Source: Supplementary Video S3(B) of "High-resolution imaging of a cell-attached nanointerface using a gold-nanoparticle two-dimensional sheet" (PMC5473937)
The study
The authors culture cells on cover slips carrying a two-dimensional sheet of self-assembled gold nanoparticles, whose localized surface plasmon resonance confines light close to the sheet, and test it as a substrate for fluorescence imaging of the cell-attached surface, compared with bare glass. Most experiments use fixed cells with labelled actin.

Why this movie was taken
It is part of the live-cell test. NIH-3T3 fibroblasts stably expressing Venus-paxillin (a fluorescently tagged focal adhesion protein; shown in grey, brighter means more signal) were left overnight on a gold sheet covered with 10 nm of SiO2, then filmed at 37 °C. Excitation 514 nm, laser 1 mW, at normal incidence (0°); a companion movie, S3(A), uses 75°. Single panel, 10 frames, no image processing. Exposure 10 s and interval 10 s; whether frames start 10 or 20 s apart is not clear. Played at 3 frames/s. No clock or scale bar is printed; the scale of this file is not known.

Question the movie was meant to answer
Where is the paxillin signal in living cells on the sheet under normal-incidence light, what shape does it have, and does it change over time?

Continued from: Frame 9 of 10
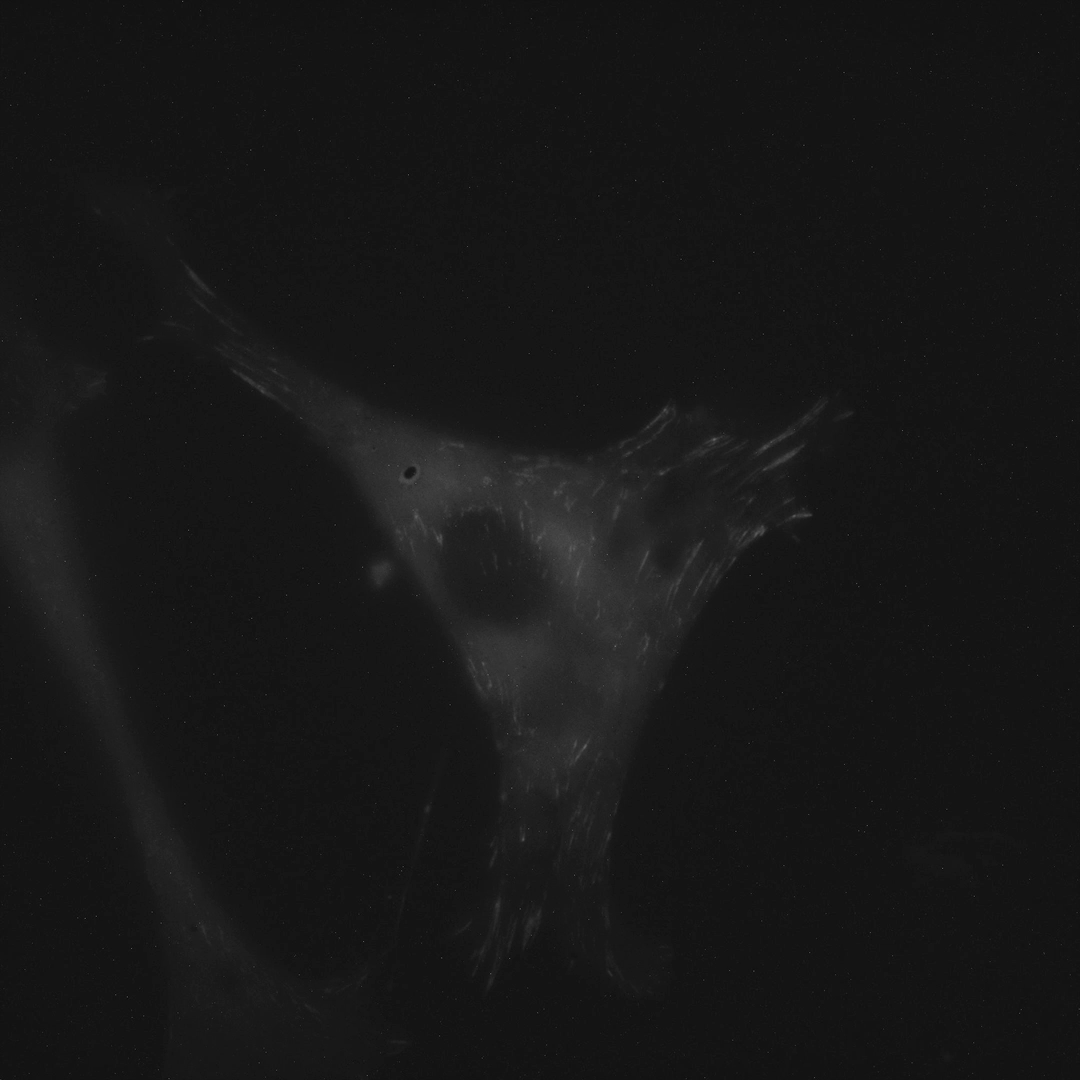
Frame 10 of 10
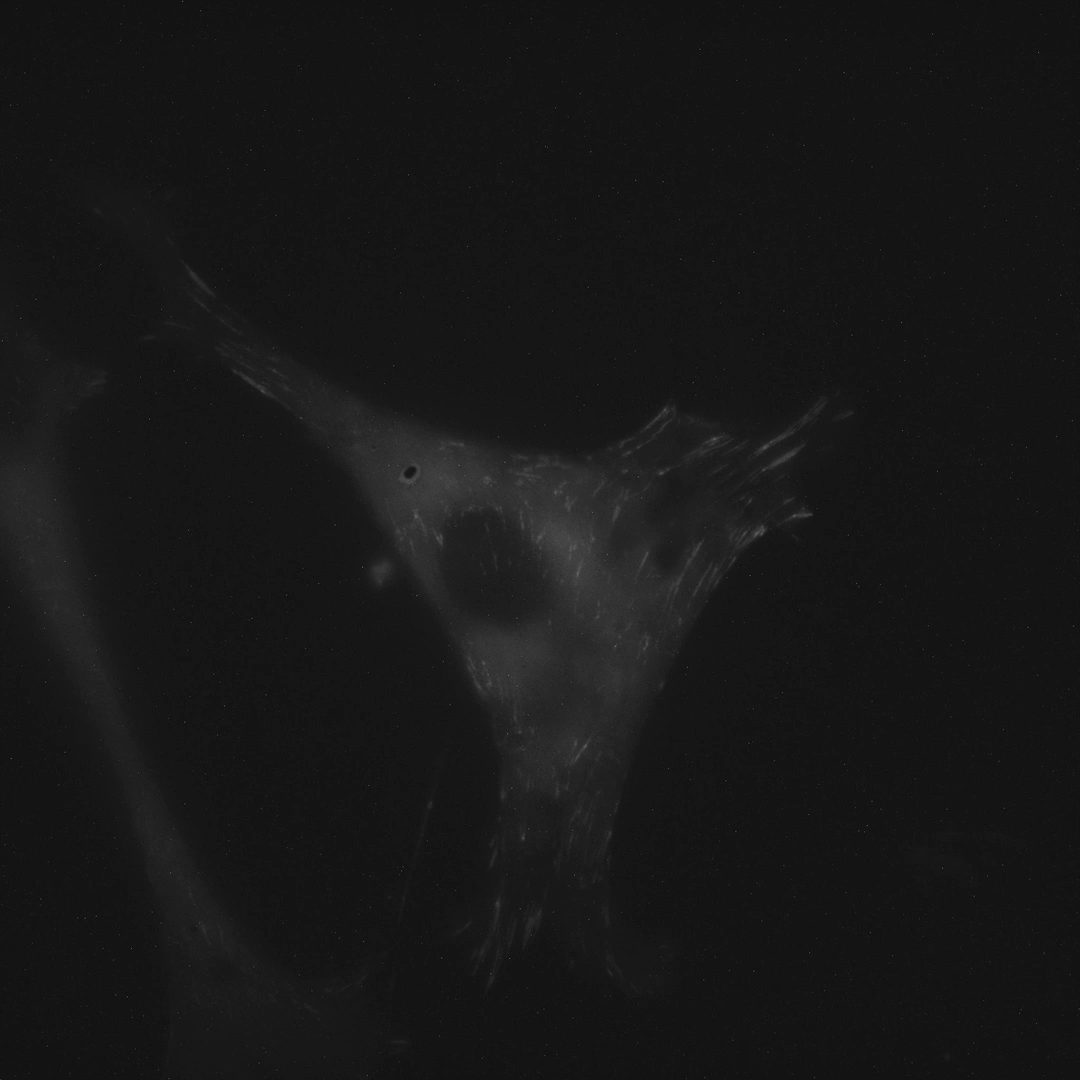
The fibroblast ends the movie held by mostly the same adhesions, but those midway along its lower arm now lie closer to the cell body. The bright streak there has shifted by about a third of its original length and lost about half its outer extent; the short streak on the arm's concave edge has moved by about its own length. Both were still moving in this last step, while the arm's outermost streaks and those of the fan and long arm have held for 90 to 180 s. Probably the sliding adhesions are yielding to inward pull while the others carry the load.

At the fan's upper edge, the diffuse patch has given way to a faint rim running between the tips of neighbouring streaks. This fits a small ruffle that folded or settled back to an edge strung between two anchors. The lobe beside the lower arm has not dimmed; its outer margin has recovered slightly. A trace remains at the fan's lower corner, and none of these flaps has gained a clear lasting streak.

The neighbour's lobe, by contrast, keeps its streaks and outline. Paxillin therefore marks fixed adhesions, slowly sliding ones and, in the neighbour, probably newly formed ones, besides the cytosolic haze.

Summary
The fibroblast holds the sheet with focal adhesions, where integrins grip the surface and paxillin joins their cytoplasmic side. Here Venus-paxillin marks narrow streaks running roughly along three arms, with haze, probably cytosolic, around the nucleus. Streaks in the fan-like and long arms and at the tip of the lower arm stay in place from frame 1 to frame 10, spanning 90 s or 180 s depending on the frame interval. Several adhesions midway along the lower arm instead slide toward the cell body, by about a third of a streak length or more, losing signal at their outer ends. Many streaks become sharper together, gradually from about frame 3 to frame 8; focus, helped by finer image encoding from frame 6, explains this better than paxillin recruitment.

Thin margins also change. A web at the fan's lower corner shrinks by frame 8 (70–140 s), a patch at its upper edge becomes a rim in frame 10, and the lobe beside the lower arm draws in its outer margin. None gains a clear lasting streak. The neighbouring cell, however, brightens a side lobe from frame 4 on and acquires short streaks in it by frames 7–9. Neither force nor actin was imaged.

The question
The movie answers this largely. Venus-paxillin lies in short, elongated streaks, densest in the fan-like arm and the lower arm's end, with spots or short streaks beneath the cell body and diffuse haze where the cell is thick. The 10 s exposure adds up brief binding, but motion blur does not explain the shape, since streaks that never move are just as elongated. Most streaks are stable; those midway along the lower arm slide inward, and the neighbour's lobe gains new ones. In other NIH-3T3 fibroblasts, adhesion assembly and disassembly average only about 0.02–0.03 per minute (PMC3136503), so little whole-adhesion turnover is expected here. Small intensity changes are unresolved because focus shifts, and the movie cannot tell how much haze lies above the attached surface. S3(A) shows other cells, also with bright haze near the nucleus, so it does not settle this.

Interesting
First, adhesions in one arm slide while others stay fixed. I am confident of the motion, less of its cause. Elsewhere, weakening the link between integrin and paxillin made adhesions slide inward in step with actin flow (PMC8007706). Imaging actin and traction together, before and after myosin inhibition, would test whether the sliding sites bear less force.

Second, the neighbour's side lobe gains streaks while the first cell's flaps gain none. I am fairly sure its signal grows, since refocusing alone should not add so much, but membrane settling onto the sheet could contribute. Longer, focus-locked filming with a membrane marker would separate extension from touchdown.

Third, a bead moves steadily along a thin strand between the cells, away from the neighbour's end, covering about two streak lengths in all. It may be cargo or a membrane swelling in a thin process; a membrane marker would show whether the strand joins the cells.

Fourth, short streaks lie within the dark nuclear oval, one visible from frame 1 and several by frames 7–10. They could anchor actin cables over the nucleus, as known in other mouse fibroblasts (PMC3344930). I am sure of the streaks, unsure of their role.

